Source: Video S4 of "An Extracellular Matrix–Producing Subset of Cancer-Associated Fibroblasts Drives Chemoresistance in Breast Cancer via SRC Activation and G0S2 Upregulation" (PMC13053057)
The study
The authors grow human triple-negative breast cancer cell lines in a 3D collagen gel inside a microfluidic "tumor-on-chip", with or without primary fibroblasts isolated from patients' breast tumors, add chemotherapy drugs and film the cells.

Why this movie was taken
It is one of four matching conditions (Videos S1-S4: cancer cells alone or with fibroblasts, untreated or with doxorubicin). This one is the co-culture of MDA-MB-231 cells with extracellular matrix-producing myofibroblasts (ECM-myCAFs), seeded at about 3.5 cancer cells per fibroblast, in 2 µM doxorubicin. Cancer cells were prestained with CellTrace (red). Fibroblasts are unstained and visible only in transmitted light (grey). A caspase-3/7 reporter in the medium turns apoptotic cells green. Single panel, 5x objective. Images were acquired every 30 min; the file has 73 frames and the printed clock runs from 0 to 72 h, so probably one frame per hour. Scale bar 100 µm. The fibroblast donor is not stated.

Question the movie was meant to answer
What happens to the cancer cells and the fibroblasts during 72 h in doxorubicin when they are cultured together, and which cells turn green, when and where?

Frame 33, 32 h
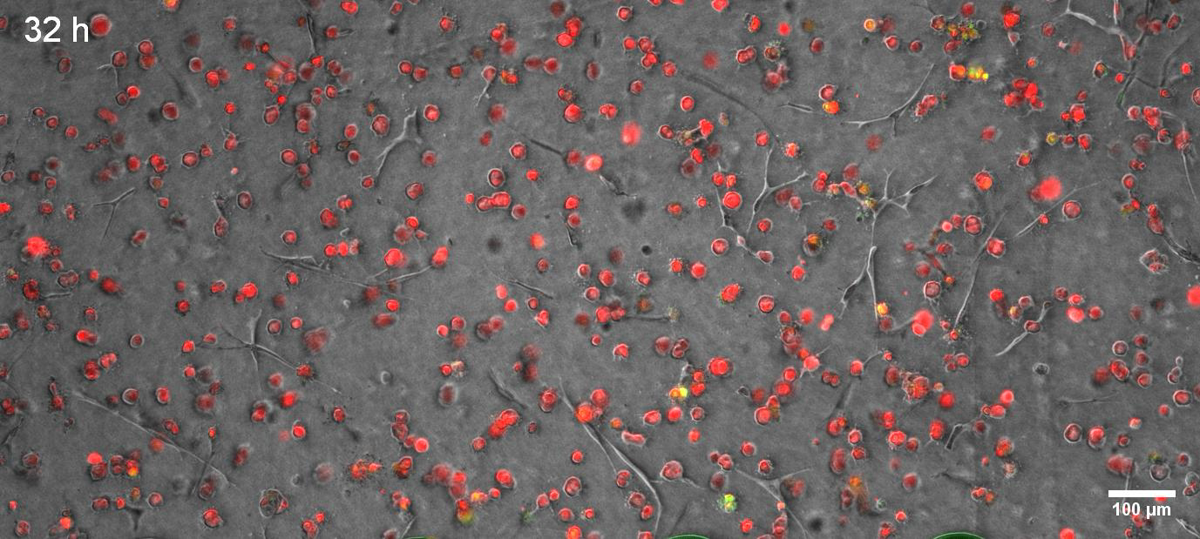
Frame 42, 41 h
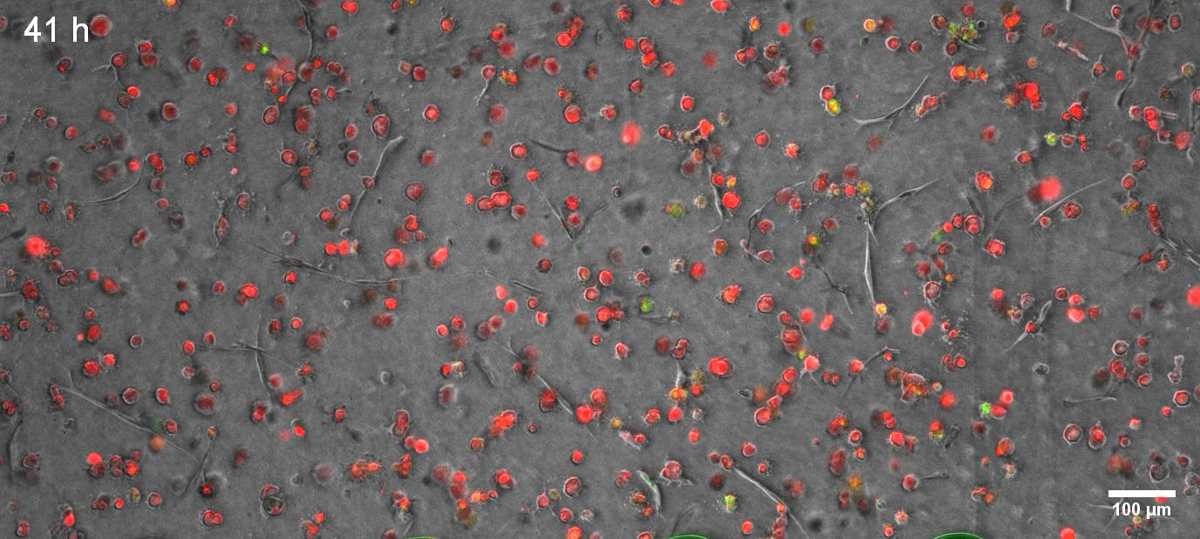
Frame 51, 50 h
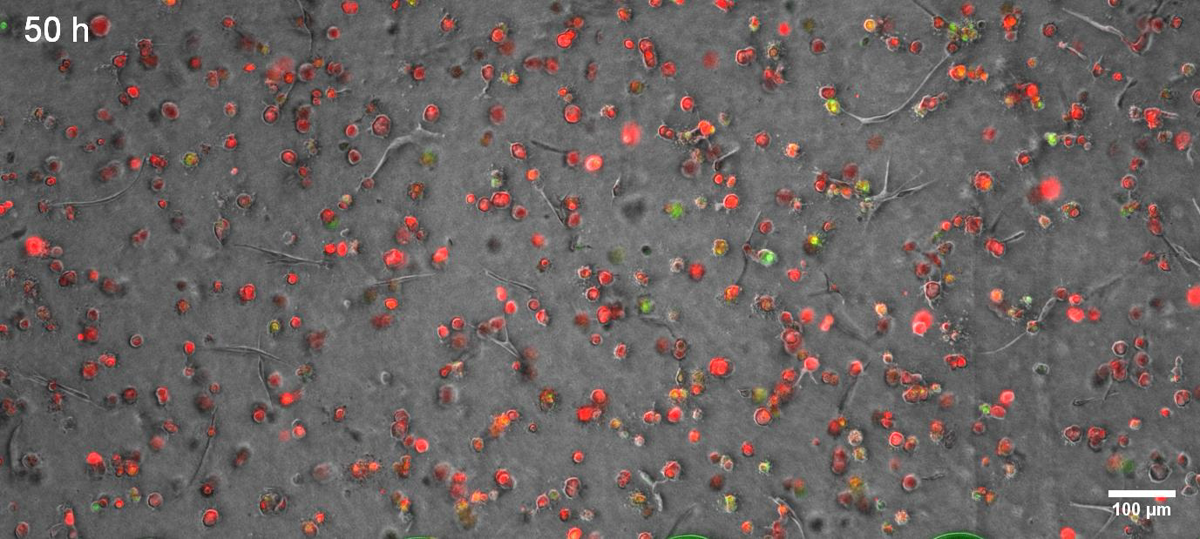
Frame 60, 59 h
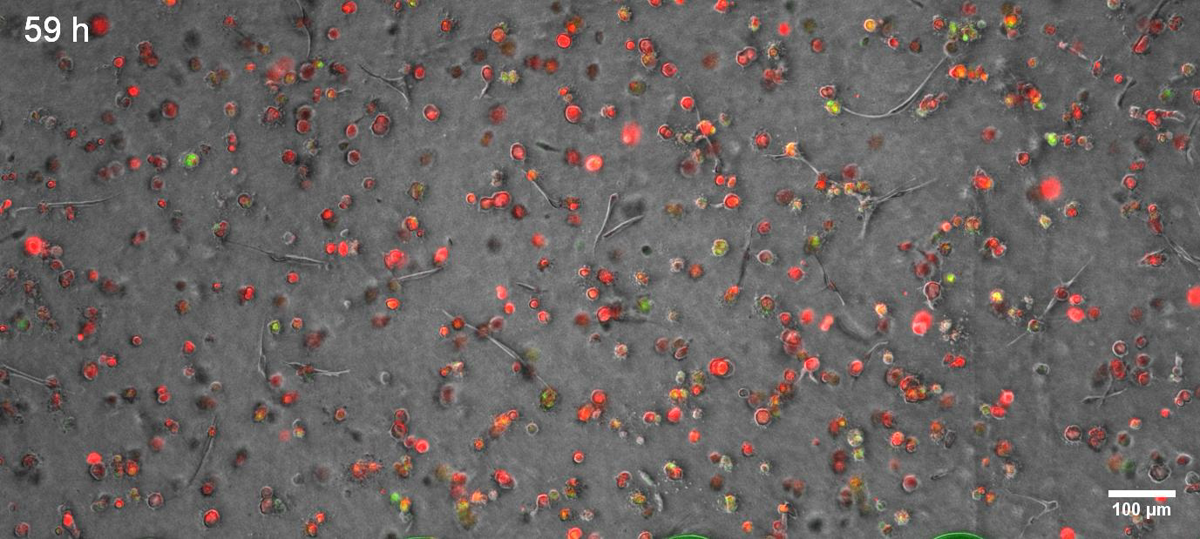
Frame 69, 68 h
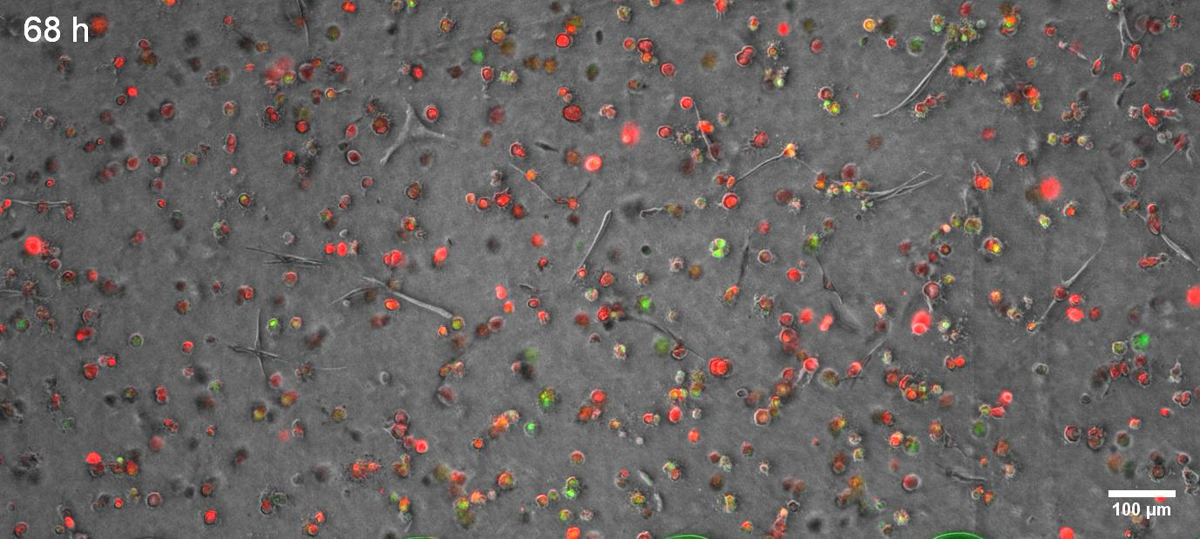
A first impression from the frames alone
CellTrace-channel signal appears inside cells that look like unlabelled fibroblasts. A small tinted patch lies in the body of the branched left cell at 28-34 h and beside it later. A compact spot also sits at the centre of the right-hand spindle from about 45 to 72 h, where a nucleus would be expected. Fibroblasts were not stained. Doxorubicin is itself fluorescent and binds nuclear DNA, so this could be drug in fibroblast nuclei. It could also be uptake of labelled cancer-cell material, dye transfer, or an elongated cancer cell mistaken for a fibroblast. If it is drug, the survivors carry doxorubicin and tolerate it, and the CellTrace channel is contaminated.

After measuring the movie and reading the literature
Red spot appears in one unstained fibroblast
Of two unstained-looking fibroblasts reported to turn red, one gains a small lasting red spot after about 45 hours and the other mainly overlaps a dyed neighbour; what the spot is was not tested, but 13 other fibroblasts sampled late in the same drug showed almost no red.

The decisive test, fibroblasts with doxorubicin but no dye in the red filter, is not available: the fibroblast-only drug movie contains no red signal. The cause of the red is therefore untested.

What is seen is narrower than reported: 1 of the 2 cells holds up. The right-hand spindle, followed from frame 36, has essentially no red until frame 44. A compact spot 8-10 um wide then appears at frames 45-46, fluctuates up to 66 units while the cell recoils, and stays near 31 to frame 73, against a background SD of 0.8. That size fits a nucleus or a piece of a dead cell.

In the left cell the red mostly belongs to a bulb on a process joined to a labelled round cell. At frame 40 the fibroblast body is clear (mean 0.2) beside a red bulb (38). This rests on one clean frame, and a faint tint at frames 14-28 in the dark cell mass is not explained.

Would drug colour many fibroblasts? In this movie 11 of 13 other hand-picked bodies at frame 66 read 6.8 or less and two read 8, against 33 for the spot. The sample was not blinded and nuclei were not identified. A rough automatic screen is mixed: 0 of 10 objects at the end of S4, but 2 of 8 at frame 48, and in S10, the other doxorubicin co-culture, 7 of 18, 4 of 12 and 3 of 11 late on. It is equally high in untreated S3 (8 of 22), so it shows no drug effect but does not exclude one. One vertical fibroblast region in S4 also read about 50 early, untraced. Drug is disfavoured, not excluded.

Labelled cancer material is the leading idea. The spindle's arm points to a caspase-positive labelled cell before the spot appears. Small isolated red spots rise in S4 (8 to 57) and with paclitaxel (19 to 49) but hardly in S3 (7 to 8) or S10 (7 to 16). These are single fields, and some spots may be fading cancer cells. No fragment was seen entering. Inside, attached, or in another plane cannot be separated at 5x, and a focus change during the recoil could have revealed an older spot.

The passages and Figures 2-4 read treat the fibroblasts as unstained and do not report this; other figures were not opened. The nearest paper opened finds rare uptake of killed, homotypic cells by fibroblasts (0.6%). A z-stack, a fibroblast marker and a dye-free drug control would settle it.

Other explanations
1) Doxorubicin in the fibroblast nucleus, about 15%. For: nuclear size and position; the drug fluoresces; the TXRed cube (560/40, 630/75) could pass some of its emission; the rough ridge screen in S10, also doxorubicin, gave 7/18 at f48, 4/12 at f60 and 3/11 at f71, up from 1/5 at f1 and about 2/9-2/10 at f12-36; the spot could be a dying, leaky cell that loads more drug. Against: 11 of 13 other bodies at or below 6.8 in S4; S10 bodies in the enlarged region look pale, not red, to the eye; the screen is as high in untreated S3 (8/22 at f48, 6/19 at f60); excitation near 560 nm is far from the drug's absorption peak (established knowledge). Display black level can hide weak signal.
2) Labelled fragment above or below the cell, about 25% (included in the 65%). For: 57 isolated faint spots in S4 at f71. Against: it stays in the same body region during recoil at f46-58; little movement after that.
3) Dim elongated cancer cell mistaken for a fibroblast, about 10%. For: a weakly red elongated cell exists in untreated S3. Against: red near 0 until f44.
4) Dye or cytoplasm transfer by contact, about 10%. Against: compact, not diffuse.
5) Focus change bringing an already red spot into view: not excluded; the rise coincides with recoil and a change in brightness.
6) Chroma bleed: unlikely for the spindle (over 25 background SDs, no bright neighbour), contributes near the left cell.

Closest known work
Nearest opened: PMC9818278, non-professional phagocytosis of heat-treated, red-stained cells: 0.6% for primary skin fibroblasts, 1.9% for MDA-MB-231. Same: occasional red-stained cells inside fibroblasts. Differs: homotypic, fixed, 2D, no chemotherapy. What would be left as new: a tumour fibroblast taking up doxorubicin-killed cancer material in 3D, which one cell in one plane does not show.
Not opened, abstracts only: PMC3344932 (fibroblasts engulf apoptotic bodies of cervical cancer cells within 30 min; the closest in topic). PMC9316567, PMC8699393, PMC6837525 (cell-projection pumping, mainly fibroblast to osteosarcoma, the opposite direction). PMC10927899 (doxorubicin uptake imaged on chip in liver tumour cells). PMC8034728 (tumour-on-chip apoptosis videos).

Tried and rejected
Ridge screen in S3, S4, S6, S10: 4-37 objects per frame, cannot separate fibroblasts from labelled elongated cells. Its S10 late values go against the statement that S10 fibroblasts are uncoloured, so that statement is narrowed to what the eye sees in one region. Left-body finder: jumped to the bulb at f30, 33, 35 and 37-39; its f31, f32 and f34 picks lie near the window edge. Vertical-fibroblast box: 49-52 at f24/f30, unresolved. Spindle motion: fell 3.2 to 2.0, but one control box fell more in size (6.2 to 3.4) and the other 3.6 to 2.9, so alive or dead is undecided. S14, meant to test drug plus fibroblasts alone, has no red (0 pixels above 20).

